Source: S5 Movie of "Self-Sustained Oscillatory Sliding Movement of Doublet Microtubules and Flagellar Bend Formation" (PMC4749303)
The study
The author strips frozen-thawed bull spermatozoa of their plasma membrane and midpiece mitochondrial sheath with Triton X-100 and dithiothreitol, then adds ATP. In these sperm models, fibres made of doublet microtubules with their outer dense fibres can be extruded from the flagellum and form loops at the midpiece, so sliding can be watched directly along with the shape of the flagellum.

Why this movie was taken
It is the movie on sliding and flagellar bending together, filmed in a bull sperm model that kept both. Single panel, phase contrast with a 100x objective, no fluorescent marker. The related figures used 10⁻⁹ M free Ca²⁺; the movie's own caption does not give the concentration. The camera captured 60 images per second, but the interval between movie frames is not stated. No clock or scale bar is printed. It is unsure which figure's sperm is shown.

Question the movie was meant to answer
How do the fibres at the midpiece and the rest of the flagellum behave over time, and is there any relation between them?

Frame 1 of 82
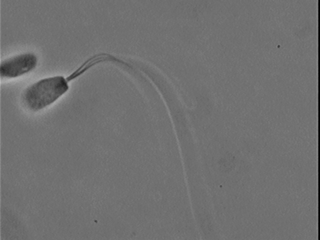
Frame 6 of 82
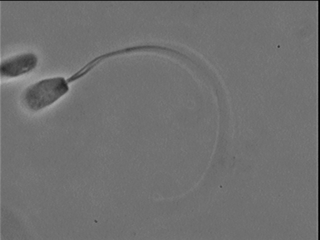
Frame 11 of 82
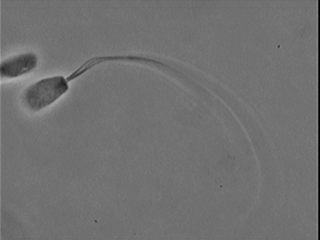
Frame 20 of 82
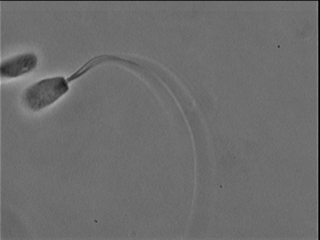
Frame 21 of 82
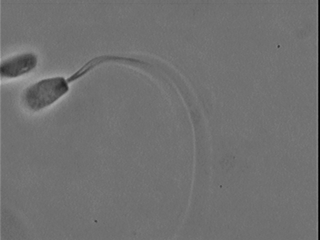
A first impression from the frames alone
Midpiece fibre loops open and close once per bending cycle without accumulating. Seen: outer fibres arch apart when the midpiece is sharply bent and the distal flagellum is nearly straight (1, 14-17, 33-35, 49, 63-65, 77-79). They merge when the midpiece unbends and the principal piece forms a C (6-7, 24-28, 40-42, 54-56, 69-72). Loop width returns to about the same size over several cycles. Established: dynein on one doublet pushes its neighbour headward, and loss of the sheath lets displaced fibres bow out. Inference: sliding is reversed each cycle, so some restraint or opposing force survives extraction, unlike one-way sliding disintegration. Passive gaping of loosened fibres is not excluded.

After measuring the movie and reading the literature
Sperm fibre gap opens and narrows each beat
In one stripped bull sperm, the gap between fibres behind the head widened and narrowed with the tail in all five beats filmed and did not grow, as the author already plotted; the fibres never fully merged.

The decisive tests are missing: no ATP-free sperm was bent passively, no dynein inhibitor was used, and only one beating sperm with loops is in the movies. What drives the gap in S5 is therefore untested.

Bull sperm stripped of membrane and mitochondrial sheath can push out fibres of doublet microtubules with their outer dense fibres, which bow behind the head. In S5 the bundle at the midpiece crest is widest at frames 15, 34, 49, 63 and 78 (8.0-8.6 px) and narrowest at 7, 26, 42, 56 and 71 (5.4-5.8 px): five of five cycles in one cell. It follows the swing of the flagellum with r = -0.95 and no lag, and does not grow over these cycles. Drift and repeated frames do not explain it.

'Merge' is wrong. Strands remain about 3 px apart at the crest in the C phase, and nearer the head the gap stays at about 3.4-3.8 px in both phases outside one event. My earlier wording, that a second gap opens in turn, fails this test (correlation -0.10). What does change is the lower strand, which bows further to the other side in five of five narrow phases, weakly in one.

For active sliding: in S1 a loop rises and falls 32 rows while sampled tail points move 3-5 px, and S4 shows the same by eye, so two of four other movies. Against, or neutral: in S5 width is almost a single-valued function of deflection, as passive shear would give, and S4 shows no clean antiphase of its two loops. I put active reversal at 0.65, passive shear at 0.28.

The finding is in the source paper. Fig 4A is this sperm, and Fig 4B plots five cycles of two sliding traces in antiphase with the bend. The text reports spontaneous retraction without bending and argues for nexin restraint; Fig 7 shows an elastase-treated sperm splayed into fibres, Fig 8 the sea urchin counterpart. The first reader's inference is the author's own.

One detail was not found there: the basal gap dropped from 3.7 to 2.5 px between frames 27 and 28, and from 3.6 to 3.0 px at 56-57, but not at the other three reversals and not in order of swing. It is about a pixel in one cell and may be rotation. Full-rate filming of several sperm, with passively bent ATP-free models, would settle both points.

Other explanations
1. Passive gaping or shear of loosened fibres imposed by the bend: about 0.28 as main cause. Seen for it: zero lag, no hysteresis; a rough arc-length difference follows local angle, r = -0.85, noisy. Seen against it, only in other sperm: S1 (measured) and S4 loops cycle beside near-static tails. Untested in S5. 
2. Projection (bundle rotates or defocuses): about 0.07. For: distal tail defocuses cyclically. Against: the lower strand changes curvature as the crest narrows, 5 of 5, more than a simple shrinkage; head outline axis varies under 3 degrees in nine test frames. Fibre rotation itself was not measured. 
3. Drift or repeated frames: excluded for the five-cycle rhythm.

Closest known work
PMC4749303 (source, opened, nearest): same cell, same cyclic loops, same coupling, same nexin argument. Left as new: only that the crest strands stay separate and the base gap holds steady (a correction to the first reader), and an unexplained 2-of-5 side event. PMC8217517 (opened at search passages and abstract): internal sliding at the sperm neck coupled to the beat in mammalian sperm; no extruded loops. PMC6249098 (opened at search passages; abstract): switching of the active side each half-beat; no bull loops in passages seen. PMC10310797 (opened at search passages; abstract): oscillatory forces in dissected axonemes. PMC9232216 (abstract only): oscillation of crosslinked dynein-microtubule complexes. The author's earlier bull paper (ref 2 of the source) was not read.

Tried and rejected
My first claim that a second, basal gap alternates with the crest: rejected, base gap correlates -0.10 with crest width; only the bow of the lower strand changes. Load-dependent collapse: rejected, 2 of 5 and not ordered by swing. S4 strict antiphase: not found; the apex trace has outliers at rows 61-66, so this is weak either way. Base width from edges: spoiled by the head halo. Strand span at the base gave false zeros at frames 29-33. Arc-length difference: noisy; correlates 0.56 with crest width, not used for sliding amounts. Hysteresis: none, does not favour active over passive. Searches found no passive-bending control in bull sperm.

